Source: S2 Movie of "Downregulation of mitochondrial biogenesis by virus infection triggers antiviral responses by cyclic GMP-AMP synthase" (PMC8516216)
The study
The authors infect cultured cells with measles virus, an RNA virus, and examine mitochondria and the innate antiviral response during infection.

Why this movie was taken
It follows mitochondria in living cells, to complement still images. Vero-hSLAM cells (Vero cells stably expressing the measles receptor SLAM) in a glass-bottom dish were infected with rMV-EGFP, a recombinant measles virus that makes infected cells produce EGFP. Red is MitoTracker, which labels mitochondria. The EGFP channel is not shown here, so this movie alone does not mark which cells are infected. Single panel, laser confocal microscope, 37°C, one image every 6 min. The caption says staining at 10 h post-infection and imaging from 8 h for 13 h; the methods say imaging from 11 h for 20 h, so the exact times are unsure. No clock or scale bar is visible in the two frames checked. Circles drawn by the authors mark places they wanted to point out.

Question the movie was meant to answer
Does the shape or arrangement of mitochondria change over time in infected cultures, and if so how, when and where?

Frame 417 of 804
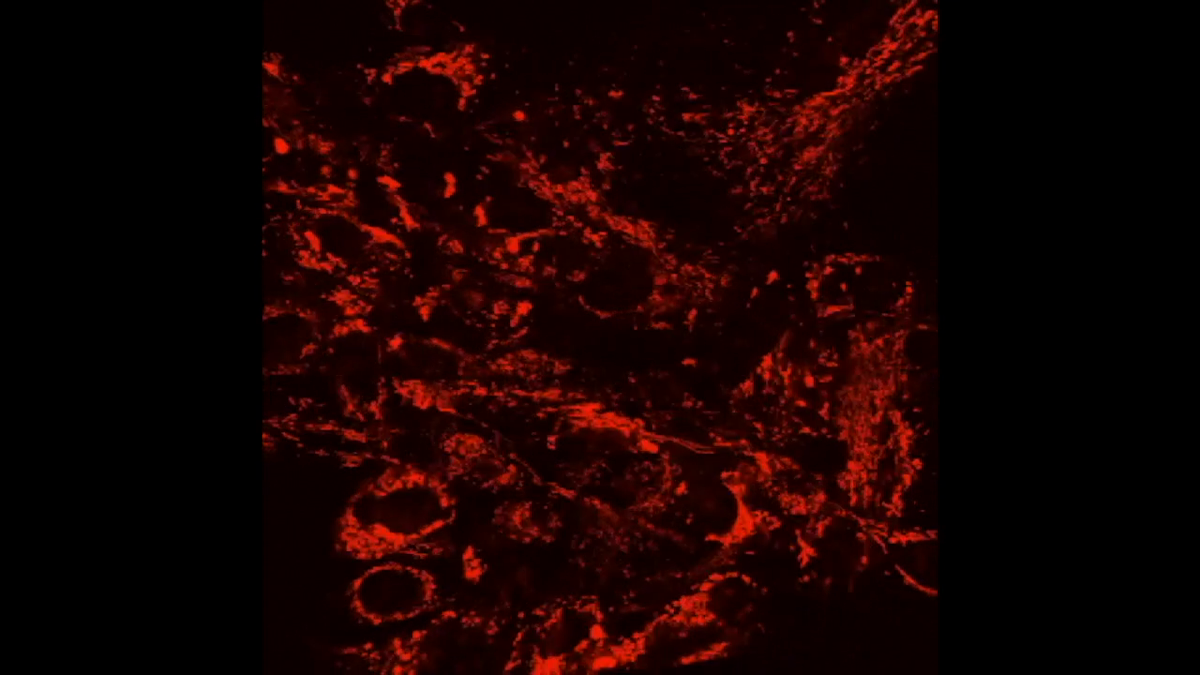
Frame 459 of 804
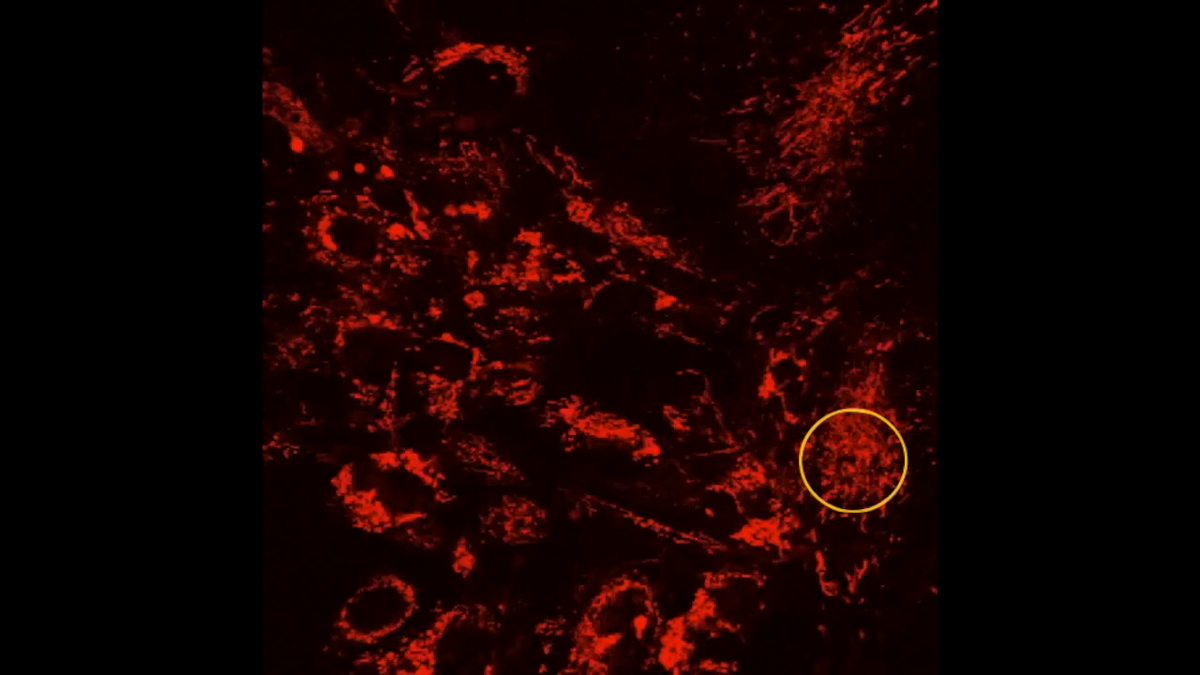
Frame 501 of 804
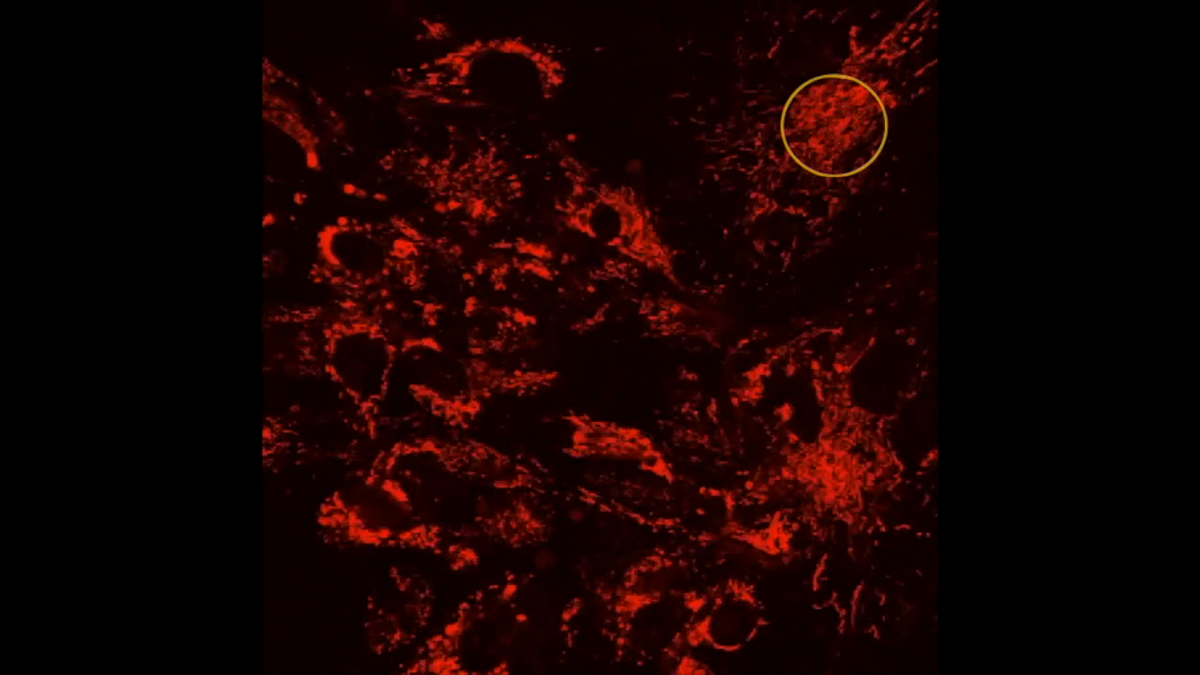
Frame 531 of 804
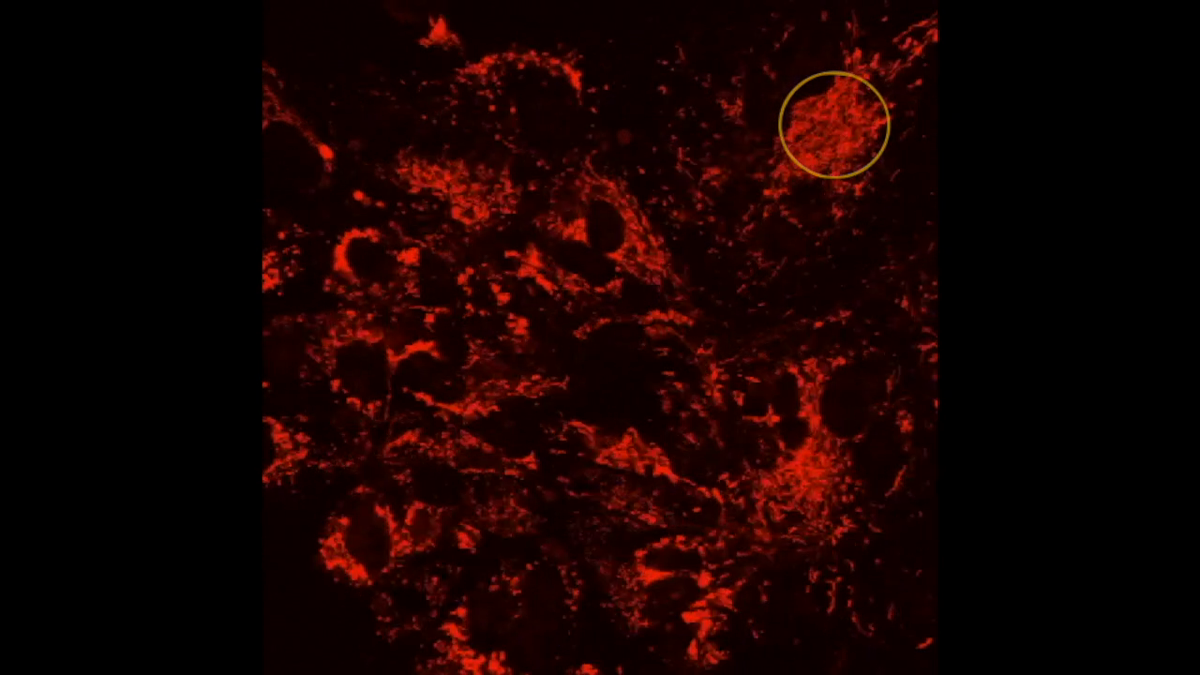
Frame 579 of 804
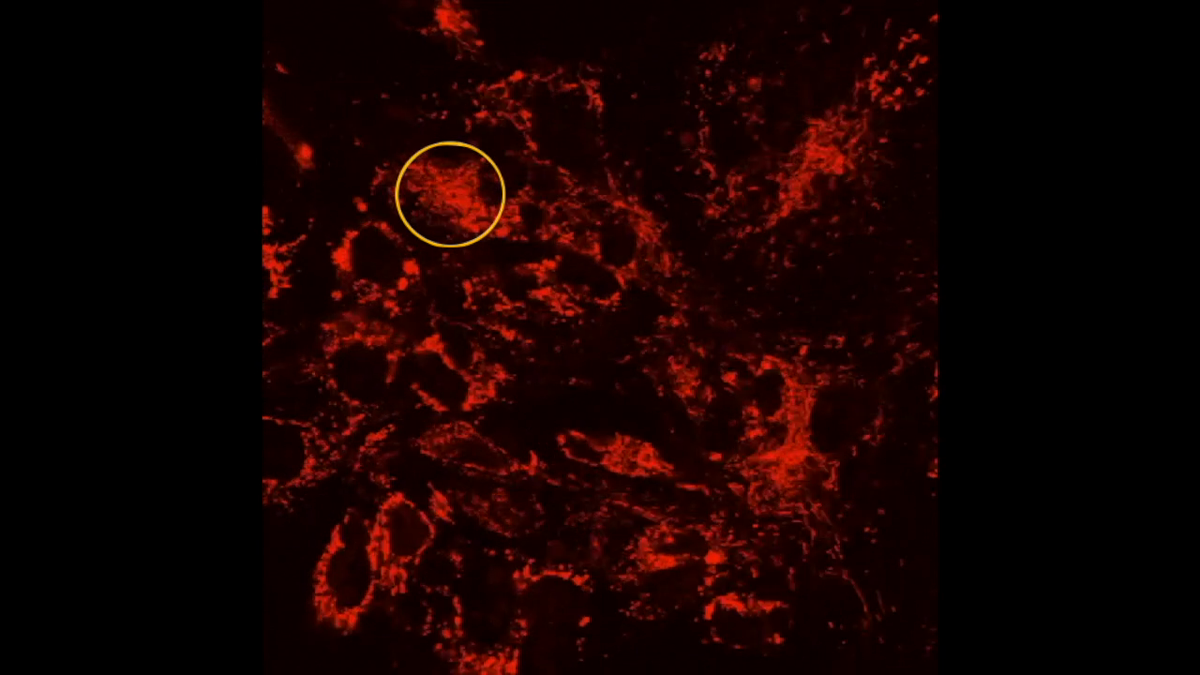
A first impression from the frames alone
Syncytial mitochondria condense, disperse and in two regions regather, like repeated cycles rather than one-way collapse. Frames: the right-edge mesh forms by about 459, loosens around 579-618, regathers to its densest state at 705-709 and disperses again from about 732. The upper-right mesh is round at 501-531, drawn out at 579, loose at 618-641, and gathered beside nuclei from about 663. The upper-left mesh forms around 549-579 and then only thins. A terminal cytopathic collapse would not be expected to reverse. Inference: each regathering may follow new fusion, which adds mitochondria and centrosomes, or the balance of dynein and kinesin may shift. The right-edge regathering overlaps its reported EGFP equalisation with the upper regions, which fits the fusion idea but rests on a single coincidence.

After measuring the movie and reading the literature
Measles syncytia: no proven cycles of mitochondrial gathering
In giant cells made by measles virus, two of three dense mitochondrial patches fade and brighten again, but most other mitochondrial spots in the same field do so too, and none of the three clearly spreads out and then rebuilds the same clump, so repeated cycles are not shown.

What is missing comes first: there are no z-stacks, no mock movie and no second field, so cycling and its cause cannot be proved here, and the test that could be run, comparison with other spots, came out against it.

Measles virus fuses cells into giant syncytia. In three regions mitochondria gather into dense patches that the authors circled. The first reader saw patches loosen and regather and proposed repeated cycles, perhaps restarted by fusion.

Two of three patches do fade and brighten again: right core 131, 99, 147; upper right 126, 68, 111. The upper left peaks once. But dips of at least 25% followed by recovery also occur in 27 of 32 other mitochondrial spots followed in the same field, including 13 of 17 in EGFP-dim or negative places; the three patches score 24%, 44% and 15%. Automatic following may inflate the comparison, so this lowers the claim and does not settle it.

Shape is the better test. In the right patch, core and non-overlapping surrounding rings rise and fall together (r = 0.85 and 0.80), so most of the change is in the amount of signal in the plane. A small loosening near 611-617 and re-tightening remain in 3 of 4 window sizes, against my reading. The upper-right patch truly disperses. What returns is wide and rings two or three nuclei; compactness does not recover at 110-130 px, but partly does at 70 px, again against my reading. Nucleoli there blur at 617-629 and return by 641, at the signal minimum, so the plane sampled changed. Field-wide bleaching is unlikely, though the right patch does track neighbours' sharpness (0.69).

Fusion is not supported as the trigger but not excluded. Right EGFP rises from 509 to 635 while the patch dims. The upper-right patch was compact before its EGFP step. Yet the gap between right and upper regions closes at about 665-701, near the right patch's brightest moment, after its rise had begun. EGFP is near its display ceiling, so the equalisation the reader cited cannot date an event.

My reading for these three patches (about 65%): one gathering, then spreading, with re-brightening from material entering one optical plane. Height change versus absorbed mitochondria is inference.

The source paper, the nearest known work, reports entangled foci and then hyperfusion, and its authors omitted kinetics; Figs 1, 3 and 6 are fixed-time. RSV gathers mitochondria by dynein, and measles syncytia lose MitoTracker signal. What is left as new is at most a small re-tightening in one of three patches.

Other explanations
1. True partial regathering (about 20%). For: right half-maximum area 6865 to 5061 between 611 and 635 and ratio 0.77 to 0.68 (110 px) by 707; upper-right 70 px ratio 0.98 to 0.80. Against: right effect small, absent at 70 px, and coupled to surrounding signal; upper-right pattern is new perinuclear rings and fails at 90-130 px apart from a slight change at 90 (0.98 to 0.90); upper left has none.
2. Regathering triggered by fusion (about 7%; not properly testable). For: upper-right EGFP steps 63 to 197 over 491-527 while core rises 76 to 126; upper-left EGFP jumps at 450-480 before its mesh grows; the dark gap between right and upper regions closes about 665-701 (minimum EGFP ratio 0.41 to 0.83), when the right mesh is brightest. Against: upper right was already compact before its step (0.60 at 491, 0.63 at 527); right EGFP rises 69 to 214 over 509-635 while its mesh dims; the right rise starts by 635, before the gap closes; the gap itself opened from about 0.9 (503) to 0.32 (647), so it is not a clean fusion clock. EGFP is near display ceiling after 650, so equalisation cannot date fusion.
3. Field-wide focus, bleaching or display change as sole cause (about 6%). For: r = 0.69 with sharpness for the right mesh; the shared 490-510 step. Against: stable EGFP-negative signal, non-synchronous meshes.
4. Terminal cytopathic collapse (about 2%). Against: filaments and perinuclear mitochondria remain at the last frame.

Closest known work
Nearest opened: PMC8516216, the source: entangled foci then hyperfused network in the same movie; left over are only the dimming/recovery measurements and comparison with EGFP.
PMC6598784 (opened, passages): RSV gathers mitochondria at nuclei then at the MTOC side, dynein- and microtubule-dependent, with live movies; differs: A549 cells, no regathering in passages read.
PMC11426520 (opened, passages): measles and Nipah infection lowers MitoTracker signal in a fusion-dependent way; differs: intensity, not arrangement, and a warning that MitoTracker intensity is not mass.
PMC9983871 (opened, passages): measles V protein damages the network in THP-1 cells; no mesh dynamics.
PMC10425843 (not opened, abstract): extra centrosomes push organelles outward, so more centrosomes need not gather mitochondria.
What is left as new: at most a small re-tightening in 1 mesh.

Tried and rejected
A check crashed. Automatic tracking lost the right mesh and gave a false minimum near 720-730; replaced by anchored tracking. My earlier r = 0.93 (core against total) was partly circular because the total includes the core; replaced by non-overlapping rings. My earlier statement that upper right never regained compactness is narrowed: it holds at 110-130 px, only slightly fails at 90, and fails at 70 px. My earlier statement that fusion was refuted is narrowed to not supported, because the gap is not a fusion clock and closes near the brightest state. Seven literature searches found no report of mesh cycling; titles and abstracts only.

